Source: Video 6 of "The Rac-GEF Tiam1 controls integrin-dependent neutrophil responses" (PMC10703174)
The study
The authors compare primary bone-marrow neutrophils from wild-type mice and mice lacking Tiam1, and test adhesion, migration, bacterial killing and activity of the small GTPase Rac. Tiam1 and Dock2 are both Rac-GEFs, proteins that can switch Rac on.

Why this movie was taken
It compares Rac activity in live neutrophils of three genotypes placed on glass coverslips. All carry the Raichu-Rac FRET reporter. Columns: wild type (left), Tiam1–/– (middle), Dock2–/– (right). Top row: brightfield, to show the whole cell. Bottom row: ratiometric TIRF-FRET (YFP/CFP), which reports only the basal cell surface near the glass. Colour gives the FRET ratio: white/red high Rac activity, blue low; printed scale 2.2 to 4.4. Scale bar 10 µm. Imaging was as for Supplementary Movie 4: from first contact with the slide, a frame every 5 s for 10 min. This file has 91 frames and no clock, so its exact duration is unsure.

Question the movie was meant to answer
How do Rac activity at the basal surface and cell shape change over time on glass, and do they differ between the three genotypes?

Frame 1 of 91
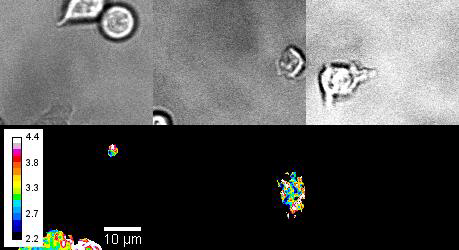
Neutrophils patrol blood in a rounded, weakly adhesive state and, on meeting a surface, grip it through integrins and flatten. Rac drives much of this change: once a GEF such as Dock2 or Tiam1 loads it with GTP, it engages the WAVE–Arp2/3 pathway, and branched actin pushes the membrane outward. The Raichu-Rac reporter reads the local balance between GEFs switching Rac on and GAPs switching it off, and TIRF limits that reading to membrane within roughly 100–200 nm of the glass. The experiment asks how losing either GEF alters basal Rac activity and spreading.

The cells start at different stages. One wild-type neutrophil is still a sphere about 9 µm across, touching down through a footprint of only about 3 µm that already contains both high and low Rac activity. A wild-type neighbour at the field edge is so flat that brightfield barely shows it, and its broad footprint has intermediate to very high ratios. The Tiam1–/– cell has a ragged, larger contact with a mosaic of low and high activity; isolated extreme values at its thin edges may be noise. The Dock2–/– cell extends projections but has no detectable footprint, so its Rac activity cannot yet be judged: absence of signal here means no close contact, not inactive Rac.

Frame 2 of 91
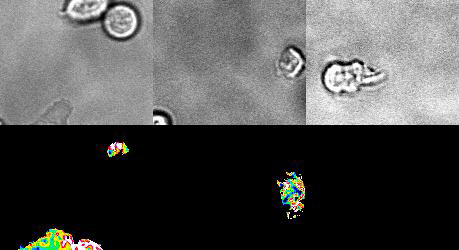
The round wild-type neutrophil is converting a touch-down point into a wider adhesion: its footprint roughly doubles in width, from about 3 to 6 µm, while the body above stays spherical. If this was one 5 s step, that is fast for actin-driven protrusion alone, so membrane settling or new folds touching the glass probably contribute. The contact is a notched arc, suggesting uneven attachment. Very high Rac activity now spans its convex margin while a low patch persists at one end, consistent with Rac switching on locally as membrane engages, though the reporter cannot show which comes first.

The Tiam1–/– cell keeps its ragged footprint and mixed activity, so it still activates Rac at the glass, but its outline barely changes. The Dock2–/– cell loses its lower projection and reaches farther with the opposite one, yet still has no detectable footprint. It can evidently change shape without close contact, although drift or tilting may contribute.

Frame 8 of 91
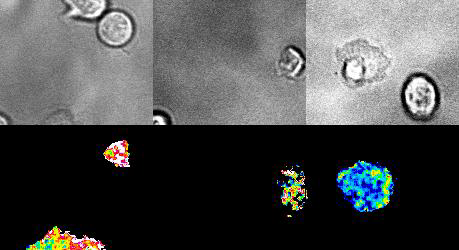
The Dock2–/– neutrophil lands and spreads explosively, even though Rac activity at its base is low. A small patch with very low Rac activity touches down while the cell still holds out projections; one frame later the body has rounded over it, and within four frames of touchdown the contact is about 14 µm wide. Its area grows by roughly 40 µm² per frame, then begins to slow. The body becomes a thin, ruffled sheet around an off-centre thick mound, so the cell is probably unfolding stored membrane and pushing it out with actin driven by whatever Rac remains (Tiam1 or other GEFs) or by Rac-independent pathways. Rac activity rises modestly, from a mean ratio of about 2.5 to 2.8, most along one margin, and stays well below wild type. Spreading speed therefore does not simply follow basal Rac activity, at least in this cell. A second, oval Dock2–/– cell drifts in without a footprint.

The round wild-type neutrophil does the reverse: its contact deepens only to a compact wedge of about 6–7 µm, yet Rac is now high across most of it. The Tiam1–/– cell keeps its shape while its footprint becomes patchier, suggesting loosening contact or weak signal.

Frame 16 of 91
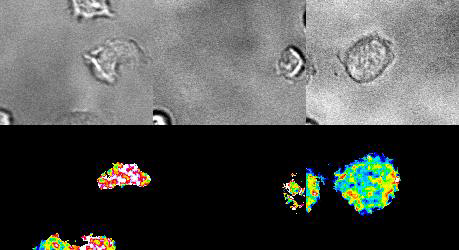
The wild-type neutrophil leaves the neighbour it was touching and turns its compact, high-Rac contact into spreading and an asymmetric shape. Its footprint first sends out separate lobes on the side away from that neighbour, under the still-rounded body, with the highest Rac activity in one lobe; the centre of contact shifts about 6 µm. The sphere then collapses, most abruptly between frames 13 and 15, into a thin fan with a thick ridge. The high-Rac footprint, now about 13–14 µm long, lies mainly beneath the fan, while much of the ridge lies outside close contact. This resembles front–rear polarity, probably with Arp2/3-driven protrusion and myosin contraction, though neither is labelled. The edge neighbour's margin develops a notch, suggesting local release.

The Dock2–/– cell absorbs its mound into a flatter, granular body while its contact widens slightly. Its Rac activity climbs to intermediate (mean ratio about 3.1), with high patches along one margin, so the low reading at landing was an early state; another GEF, possibly Tiam1, may supply this slower rise. Another Dock2–/– cell attaches at the field edge with intermediate activity. The Tiam1–/– cell keeps its shape while its patchy footprint shrinks, implying weakening contact.

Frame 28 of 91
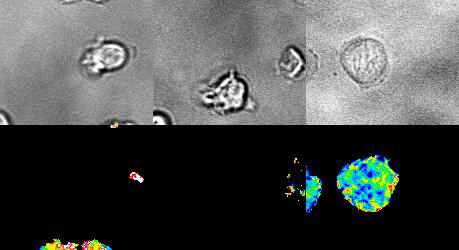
The wild-type neutrophil withdraws its spread, so high basal Rac activity does not ensure lasting adhesion. The thin fan gathers into a thick body within about two frames, and contact is lost first beneath the ridge side, leaving a tapering strip and then a patch of about 3 µm. That last contact remains high in Rac activity and lies on the fan side, fitting a front that grips after the rear lets go. Myosin contraction and integrin release probably drive this, but weak integrin engagement could do the same. The body stays nearly in place, rounds, then forms small projections, so this is not sustained migration.

The Dock2–/– neutrophil keeps its broad contact and becomes flatter and smoother. Its rise in Rac activity levels off rather than reversing: the mean ratio slips only from about 3.1 to just under it, with low patches dotting the interior and higher activity persisting along parts of the margin.

The attached Tiam1–/– cell's footprint dwindles to specks under an unchanged body. A second Tiam1–/– cell settles into focus with ruffles and projections, but makes no detectable contact.

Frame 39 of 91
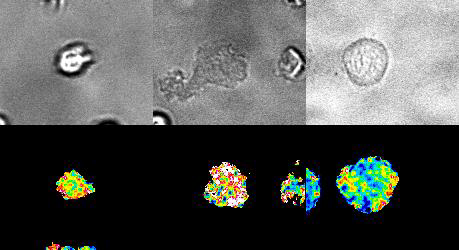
The second Tiam1–/– neutrophil now lands and spreads, showing that Tiam1 is not required for high basal Rac activity. It stretches, divides into two masses joined by a neck, and one mass flattens onto the glass. Its footprint, barely detectable at frame 33, is about 9–10 µm wide by frame 39. Rac is low in the centre of the first patch, then very high across much of the contact, probably driven by Dock2. The other mass has no footprint; it may be an uplifted rear or another cell. Some extreme ratios may be noise from weak signal.

The wild-type neutrophil loses detectable contact, then regains it through a strip with very high Rac activity. As the cell rounds, this contact becomes compact and its activity falls to intermediate–high, suggesting a transient burst. The cell shifts about 7 µm, by crawling or drift.

The first Tiam1–/– cell regains patchy contact, so its earlier weakening was reversible. The Dock2–/– cell stays broadly attached with shifting, mostly low-to-intermediate activity, so contact area still does not track Rac level.

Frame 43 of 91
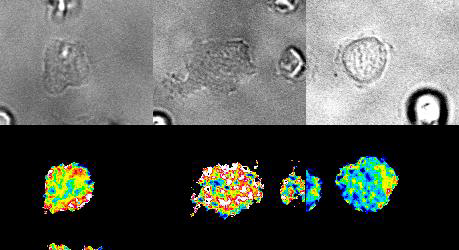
The wild-type neutrophil spreads a second time, so its earlier withdrawal was reversible. Its footprint nearly triples in area, from about 55 to 150 µm², to 12–14 µm across, while the sphere sinks into a thin sheet, and the contact now underlies nearly the whole cell. Unlike the first, lobed spreading, this one is nearly even around the edge, and it happens at lower overall Rac activity: the mean ratio is about 3.5, against about 4.1 during the first. A separate wild-type recording from the same study behaves alike, with very high Rac in the compact contact falling as the cell spreads, so high whole-contact activity is not needed to extend it. Rac activity stays lower centrally and rises toward the rim, and from frame 41 the highest activity persists and widens along one margin. This fits Rac-driven actin protrusion at a growing edge, perhaps the start of polarity, although no directed movement follows yet.

The spreading Tiam1–/– cell also enlarges its contact, to about 13 by 17 µm, with very high Rac activity still scattered throughout. Its footprint reaches toward the neck as the smaller mass thins, making a connected part of the same cell more likely.

The Dock2–/– cell keeps its area but loses high Rac activity on one side, leaving a marginal crescent opposite. Broad attachment evidently persists with mostly low-to-intermediate Rac.

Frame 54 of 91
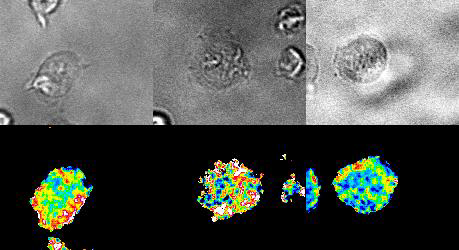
The wild-type neutrophil turns its even spreading into a front–rear axis and begins to shift. Its high-Rac margin pushes outward by roughly 5 µm by frame 49 and then stops; the opposite side, which keeps a low-Rac border ending in a small point, holds still until about frame 51 and then withdraws roughly 1.5 µm. This supports the earlier suggestion of emerging polarity, with Arp2/3-driven protrusion probably favoured at one side and later contraction at the other. The advance ends as the leading edge meets the edge neighbour's footprint around frames 49–52. They then separate as the neighbour's contact shrinks sharply and the wild-type edge draws back slightly, perhaps a response to touching, perhaps independent retraction.

The spreading Tiam1–/– cell draws its smaller mass into one rounder, ruffled body, supporting the single-cell reading. Its broad contact persists, but low-Rac areas spread through the interior while very high activity remains in marginal patches, so its initial widespread activation is fading.

The Dock2–/– cell keeps its area, and its high-Rac crescent fades as another rim segment rises: its Rac activity is shifting around the edge without producing a comparable advance.

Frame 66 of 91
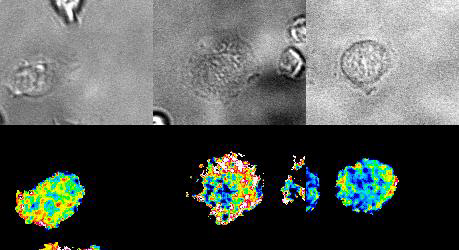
The wild-type neutrophil re-aims its front, so the axis proposed earlier was provisional. The end holding the thick ridge, where Rac activity is already high at frame 54, starts to move out from about frame 58, forms a lobe from about frame 62, and advances about 4 µm in all; the opposite border, with lower Rac activity, withdraws roughly 2 µm, and the granular body shifts the same way. This looks like a short crawl, probably protrusion at a Rac-rich edge plus rear contraction. Rac activity marks that end before it protrudes, but the old flank stays just as Rac-rich until about frame 62 without advancing, so high Rac alone does not predict which edge moves. Overall activity meanwhile eases to a mean ratio of about 3.3. The edge neighbour regains contact, mostly by frame 66, so its retraction was reversible.

The spread Tiam1–/– cell loses its central ridges and flattens further; low Rac activity gathers in the interior and out to one margin, facing a persistent high arc of rim. A third Tiam1–/– cell settles against the small attached one and makes sparse contact with high, noisy Rac activity from about frame 54.

The Dock2–/– cell draws in a blunt corner without advancing, and low-Rac areas enlarge slightly across its interior while one rim segment stays high, again separating stable adhesion from high Rac activity.

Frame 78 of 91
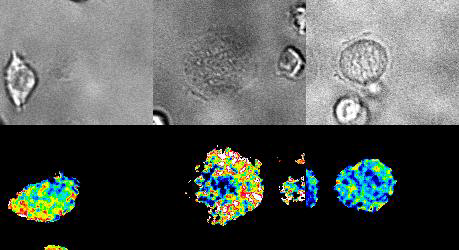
The wild-type neutrophil keeps crawling on the heading it took earlier, then stalls. The Rac-rich end advances about 2 µm and tapers by frame 74 before slipping back slightly, the low-Rac end retracts about 1 µm, and the thick body moves roughly 3 µm toward the front. The body then abruptly becomes a spindle across the footprint's axis, between frames 76 and 78. Its tips lie outside close contact, so they are probably lifted folds or projections, while the footprint still spans the thin sheet behind it. This is not the textbook thin front and bulky rear: Rac marks the direction, but the sheet may be gathering into the body, perhaps by contraction. The edge neighbour's contact shrinks again.

The spread Tiam1–/– cell stays flat, with very high activity along much of the rim around a low-Rac interior that still reaches one margin.

The Dock2–/– cell's last high-Rac rim segment fades, yet its contact persists even as a rounded cell passes over and beside it. That visitor makes no detectable contact and probably drifts.

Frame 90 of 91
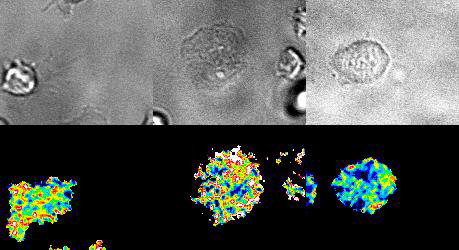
The wild-type neutrophil stops advancing and splits its front. The spindle tips lying outside close contact at frame 78 become lobes gripping the glass, first one, then the other, raising the contact area by about a third. Rac activity is very high in the first lobe around frames 80–84 (mean ratio about 4.1–4.3) and then falls to about 3.6; in the second it rises only modestly, to about 3.9 near frame 87, and slips slightly by frame 90. Two Rac-rich zones may be competing as the cell chooses a direction. Meanwhile the body thins into a sheet by frame 84, then gathers into a sphere over the front, while the broad footprint stays behind: rounding, perhaps by contraction, need not release adhesion.

The spread Tiam1–/– cell keeps its area, but Rac activity returns to parts of its low interior after about frame 84, and parts of its rim stay high, so the earlier ring-like pattern was temporary.

The Dock2–/– cell becomes slightly oval as a corner extends. Modest Rac activity reappears at the rim while its interior stays low, so the earlier fading was not final.

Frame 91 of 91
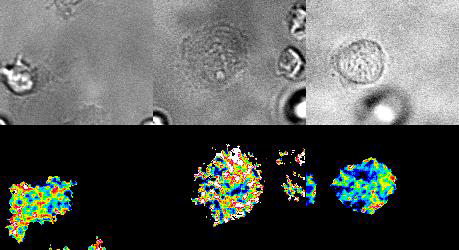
The neutrophils change shape above the glass while their basal adhesion and Rac activity stay almost constant, so the cell body can remodel faster than the contact beneath it. The wild-type cell's sphere breaks into an irregular body with new projections, yet its footprint keeps the same outline, with Rac still higher at the end under the body. The rounding was therefore brief; cortical contraction probably relaxed locally as actin pushed out again.

The Dock2–/– cell's thick body narrows by about 2 µm and rounds, leaving a thin skirt over an unchanged, mostly low-Rac contact. A rounded cell appears beside it without a footprint, probably drifting. The Tiam1–/– cell keeps its very high activity along parts of the rim. Imperfect timing between the brightfield and FRET channels could exaggerate this mismatch.

In these few cells, once all have spread (frames 43–91), mean basal Rac ratio is highest without Tiam1 (about 3.6), slightly lower in wild type (3.4) and lowest without Dock2 (3.0). Losing Tiam1 therefore does not lower basal Rac and may raise it, while losing Dock2 lowers it without preventing spreading. The main wild-type cell alone repeatedly rebuilds polarity and crawls.

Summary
Neutrophils on glass engage integrins, flatten and form Rac-rich zones where Arp2/3-driven actin probably pushes the membrane outward. Times assume 5 s per frame.

The wild-type cell lands as a sphere on a tiny footprint, leaves the neighbour it was touching, fans out over very high Rac activity by about 1.25 min (frame 16), then rounds and briefly loses contact (frames 16–39). It spreads again by 3.5 min (frame 43) at lower overall activity that rises toward the rim, polarises until it meets a neighbour, re-aims and crawls about 4 µm (frames 54–78). Its front then splits into two lobes, the first very Rac-rich, the second less so (frames 78–90).

A Tiam1–/– cell lands late (about 2.7–3.2 min, frames 33–39), flattens with high, patchy Rac activity, and stays spread; low-Rac areas grow to frame 66, then partly reverse after frame 84. Another Tiam1–/– cell barely changes shape over a fluctuating contact, and a third makes sparse contact beside it from frame 54.

The Dock2–/– cell lands within the first 35 s at very low Rac activity, spreads fast, rises to intermediate by frame 16, then drifts down slowly to a stable, low-to-intermediate disc.

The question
The movie answers partly. Basal Rac activity is dynamic in all three genotypes. The wild-type cell has its highest activity in its small early contacts (mean ratio about 4.1, frames 2–38), then intermediate levels biased toward its active edge (about 3.4, frames 43–91), while its shape cycles between round, spread and polarised. Once spread, the Tiam1–/– cell averages about 3.6, somewhat above wild type, without clear crawling (frames 43–91). The Dock2–/– cell averages about 3.0 and stays below wild type throughout, yet its contact is broad and stable (frames 16–91). Dock2 is therefore limiting for basal Rac here, whereas Tiam1 is not and may restrain it. Other work on glass agrees that Dock2–/– neutrophils adhere and spread but have low basal Rac and fail to polarise (PMC10293741). With only two or three footprints per genotype, unequal landing times and noisier, speckled Tiam1–/– ratios, the small Tiam1 effect remains unproven from this movie alone.

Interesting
1. The Dock2–/– cell spreads to about 14 µm within frames 4–8 while basal Rac is low. Membrane unfolding, integrin adhesion or Rac-independent actin could suffice. I am confident of the sequence, unsure of the cause. The low start is not general: another Dock2–/– cell from this study lands with a high ratio (about 3.9) that falls below 3 as it spreads. Signal timing during fast landing might contribute. Test: simultaneous two-channel imaging of many landings, with Rac or Arp2/3 inhibition and integrin blockade.

2. High Rac activity marks the wild-type end before it protrudes (frames 54–66), but an equally Rac-rich flank does not advance until it fades; later one lobe and then, weakly, another rises (frames 80–88). Rac zones may compete to set direction, with something else deciding the winner. Confidence is moderate for the timing, low for causation. Test: photoactivate Rac at one edge, and cross-correlate edge velocity with Rac across many wild-type and Tiam1–/– cells.

3. The wild-type body rounds over a footprint that stays spread (frames 84–90), although earlier rounding released contact (frames 16–28). Adhesion maturity might decide which happens. Confidence is moderate, since channel timing is uncertain. Test: image labelled myosin and active β2 integrin together, with and without myosin inhibition.

